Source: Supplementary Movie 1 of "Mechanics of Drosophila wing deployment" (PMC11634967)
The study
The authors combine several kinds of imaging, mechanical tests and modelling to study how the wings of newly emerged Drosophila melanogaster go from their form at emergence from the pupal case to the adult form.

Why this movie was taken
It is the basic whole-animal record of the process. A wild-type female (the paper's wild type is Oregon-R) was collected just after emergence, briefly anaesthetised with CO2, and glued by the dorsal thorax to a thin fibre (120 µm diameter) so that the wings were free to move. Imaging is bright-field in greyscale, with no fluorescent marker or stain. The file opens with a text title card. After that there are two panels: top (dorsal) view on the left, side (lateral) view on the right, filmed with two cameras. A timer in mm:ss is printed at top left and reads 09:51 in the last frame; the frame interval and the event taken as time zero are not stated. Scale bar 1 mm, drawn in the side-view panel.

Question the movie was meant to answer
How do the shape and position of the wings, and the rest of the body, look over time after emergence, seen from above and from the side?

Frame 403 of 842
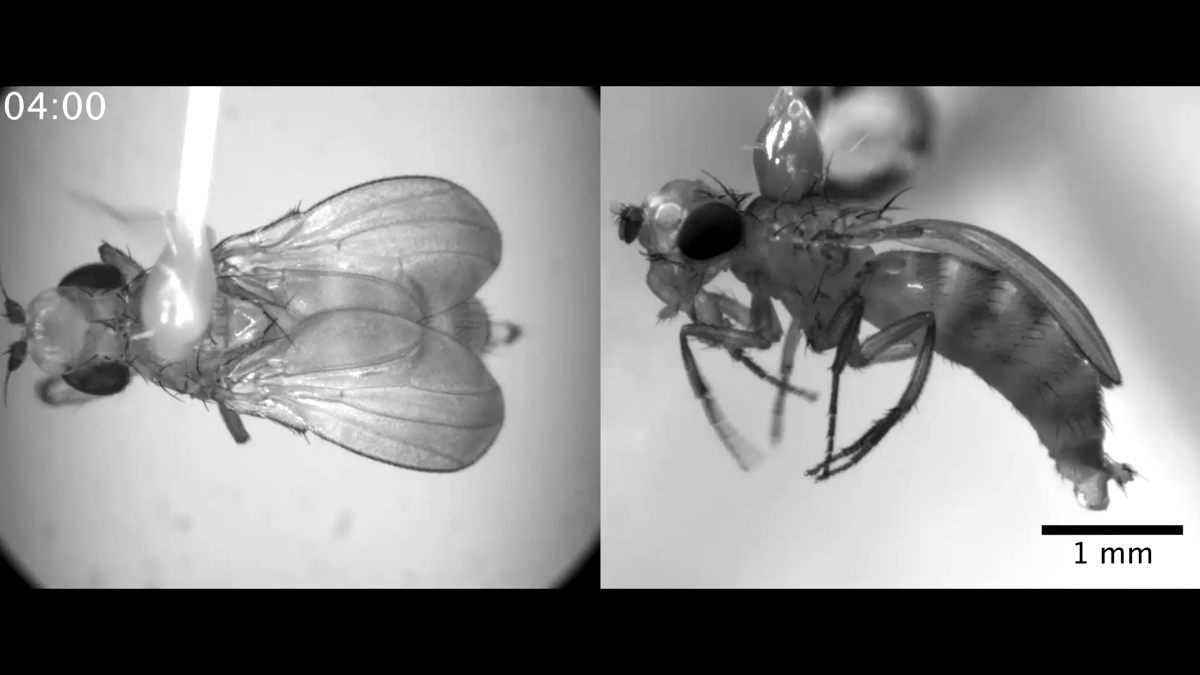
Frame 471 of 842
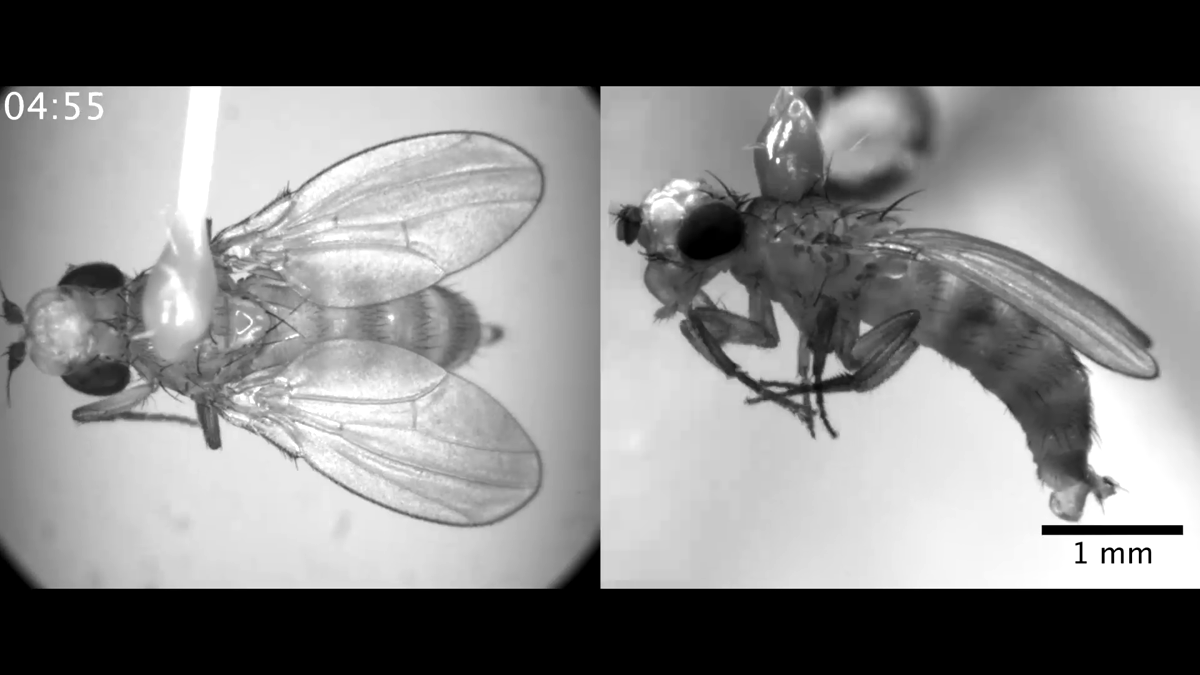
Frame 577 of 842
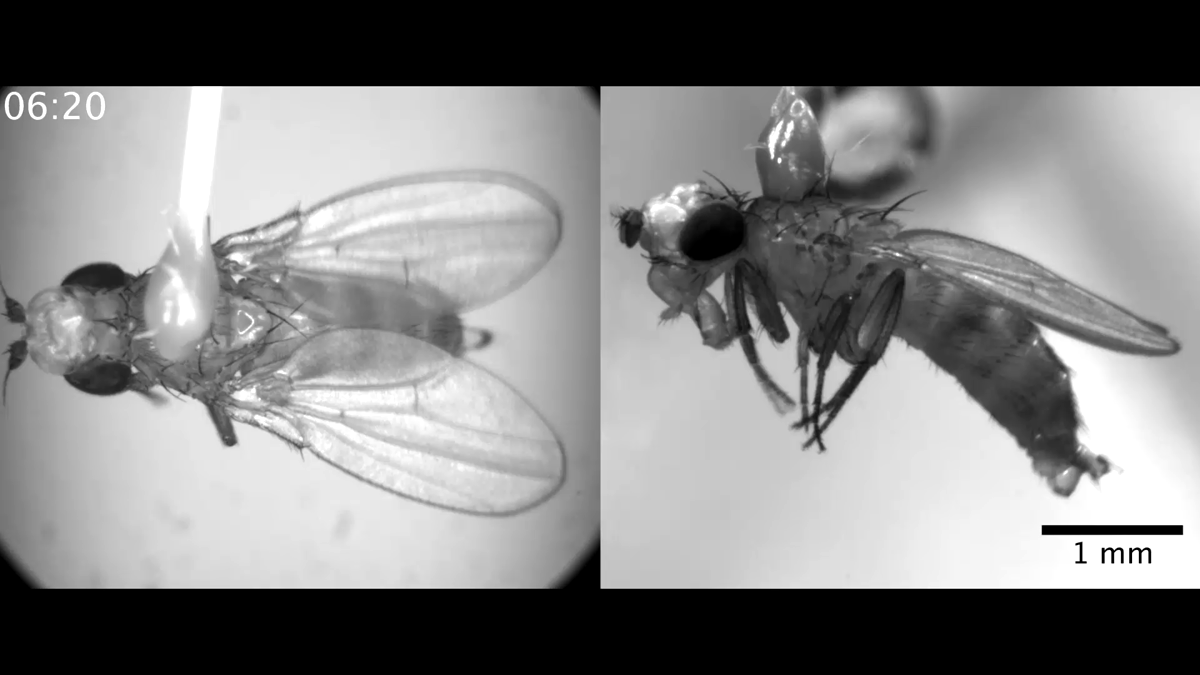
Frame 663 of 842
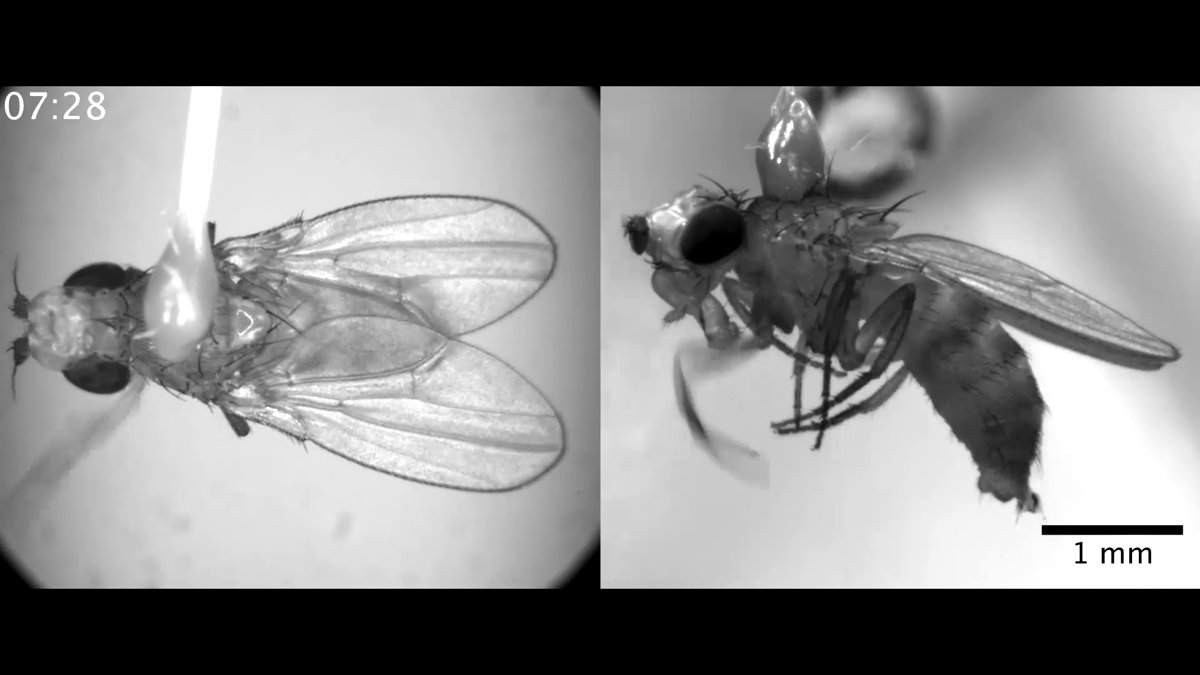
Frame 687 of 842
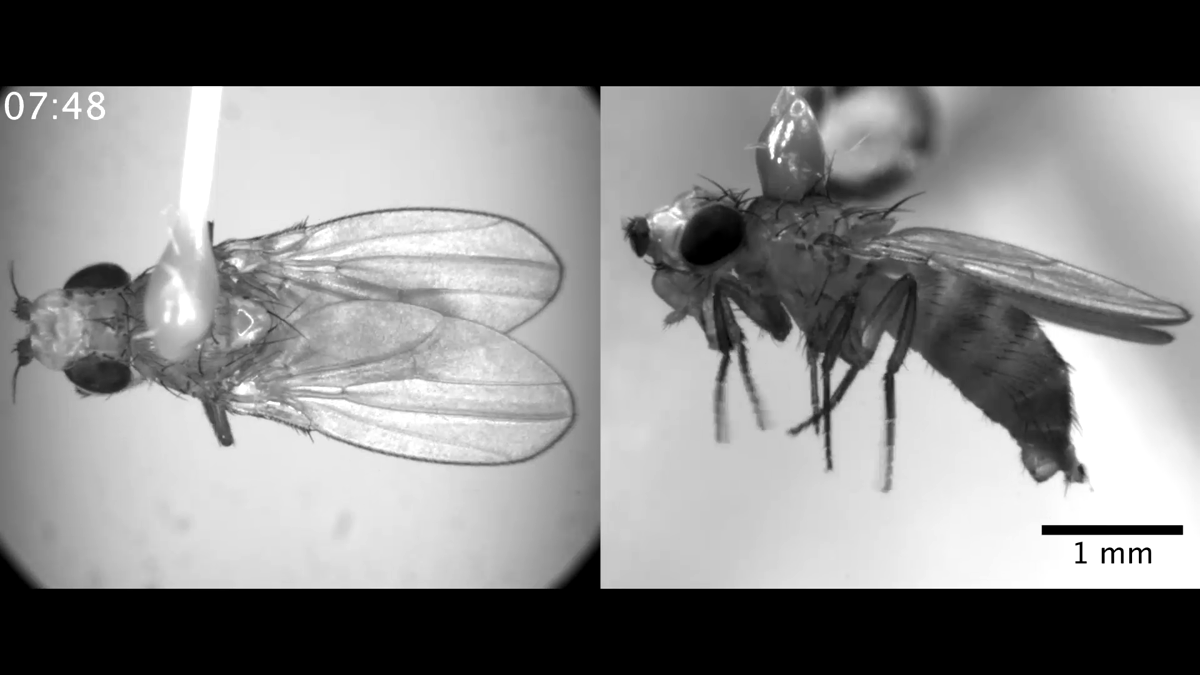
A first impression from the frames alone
Bright patches fill the head late, after most wing opening, and largely vanish when the head collapses. Seen: rounded bright patches appear from about 03:44, merge into a bright mosaic by about 05:00, persist through 07:48, and are much reduced at 07:56-08:00 as the frons collapses. Inference: they may be air-filled sacs. Their onset after the large wing-opening steps suggests air could be replacing haemolymph that moved into wings and body. Swallowed air and reflections from stretched cuticle are alternatives. Loss at collapse could mean air leaves, sacs are squeezed or shift, or the surface merely changes angle.

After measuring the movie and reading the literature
Bubble-like sacs brighten inside the fly's swollen head
In three of eight filmed flies whose head could be followed, bright rounded patches that may be filling air sacs spread through the swollen front of the head while the wings were still enlarging; in the main fly some of them stayed visible after the swelling collapsed.

No test available here shows gas, and the effect is not universal: it is seen in 3 of 8 flies whose heads could be followed. The claim is limited to those.

A newly emerged fly swells its ptilinum, a soft pouch at the front of the head, while blood pressure opens the wings. In the main film the pouch first inflates as a smooth grey dome. Around 03:37 a bright patch appears, and by about 05:00 a mosaic of bright domes fills the pouch. Bright side-view pixels go from 0 at frame 371 to 1315 at frame 481. The top camera sees the same rise on both sides, while glue, background and eye position stay steady. Compression makes exact seconds unreliable.

The first reading needs two corrections. The patches begin after the folds open, but with the silhouette at only about 60% of its gain, so they accompany wing enlargement. And they do not simply vanish at collapse: their area has been shrinking since about frame 530, falls further as the pouch retracts, and 13% of the peak remains at the end, in bright folds.

The same test on Movie 6 gives a mixed result. While the pouch is inflated, the bright-spot fraction rises in F2 (0.13 to 0.34) and weakly and late in F3 (0.25 to 0.31). It stays flat in males M1 and M3; the third male's head is cropped. The fly with interrupted deployment inflates its pouch without a mosaic, the pressure-probe fly is equivocal, and the Curly film is lit differently. Sex, lighting and stage are confounded.

Gas-filled air sacs under transparent cuticle fit the main fly best (inference, about 55%). Drosophila heads contain such sacs, and air-filled tracheae reflect light. The nearest opened study shows olive-fly sacs whitening under clear cuticle as they inflate after emergence. White fat tissue and cuticle glare remain live rivals. Gut air is unlikely, because the paper confines it to the digestive tract.

The paper describes ptilinum inflation and deflation; the figures and supplement pages viewed do not report these patches (text and supplements). Air-sac expansion around emergence is known in other insects, so this is probably a new case of a familiar process. That air replaces blood sent to the wings is untested. Phase-contrast X-ray of the head in both sexes, or cross-polarised imaging with spiracles sealed, would decide.

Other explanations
1. White tissue (loose larval fat-body cells, general knowledge) moving against the ptilinum: ~0.2. For: opaque, white, could vary between animals. Against: first patch is 15-18 px wide (~0.12 mm at ~139 px/mm read by eye from the overview) and arc-edged domes enlarge in place rather than drift. One search found no direct record.
2. Glare or wrinkling of the frons cuticle: ~0.17. For: late top-view highlights are wrinkle-like; lighting differs between flies, which could explain the negatives. Against as the main cause: two cameras, both sides, steady eye position, and an earlier well-inflated smooth dome (frames 315-363) without patches.
3. Swallowed gut air reaching the head: ~0.05. The paper confines it to the digestive tract.
4. Exposure, compression or mounting artefact: ~0.03. Glue and background flat; codec affects step timing only.

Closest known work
Nearest: PMC8285419 (opened, passages): olive fruit fly. Same: white patches under transparent head and thorax cuticle are air sacs; scutellar sacs are compressed before emergence, start inflating at emergence, complete by 24 h. Differs: other species, permanent patches, followed in the scutellum over hours. Left as new: bright domes appearing in the ptilinum of Drosophila over ~1.5 min during wing enlargement (main fly), with gas not shown.
PMC3753266 (opened, passages): Drosophila head air sacs form mid-pupa; air-filled tracheae reflect light. No post-eclosion film.
PMC10113369 (opened, passages): cicadas; tracheal expansion suggested to replace withdrawn haemolymph; cites locust air-sac expansion in abdomen and thorax. Not head, not flies.
PMC8776771 (opened, passages): moth MRI, air sacs as volume reservoir before eclosion.
PMC4736026 (abstract only): gas filling of Drosophila embryonic trachea.
PMC11634967 (source, opened): ptilinum inflation and collapse only.

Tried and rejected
Rejected for the main fly: exposure drift; head rotation at onset; single-camera glare; complete disappearance at collapse; 'after most wing opening' in area terms; sub-second popping (codec). Rejected as a general claim: that every deploying fly shows it.
Failed measurements, not used: Movie 6 texture SD and percentiles in a check (F1 texture SD did not rise; an artefact in M1 at ~frames 290-310; late male rises follow head retraction); M1 silhouette in a check (background failure); upper-wing reach in a check (flat at ~314 px to frame 441 because the abdomen dominates); scale bar in a check (hit a border).

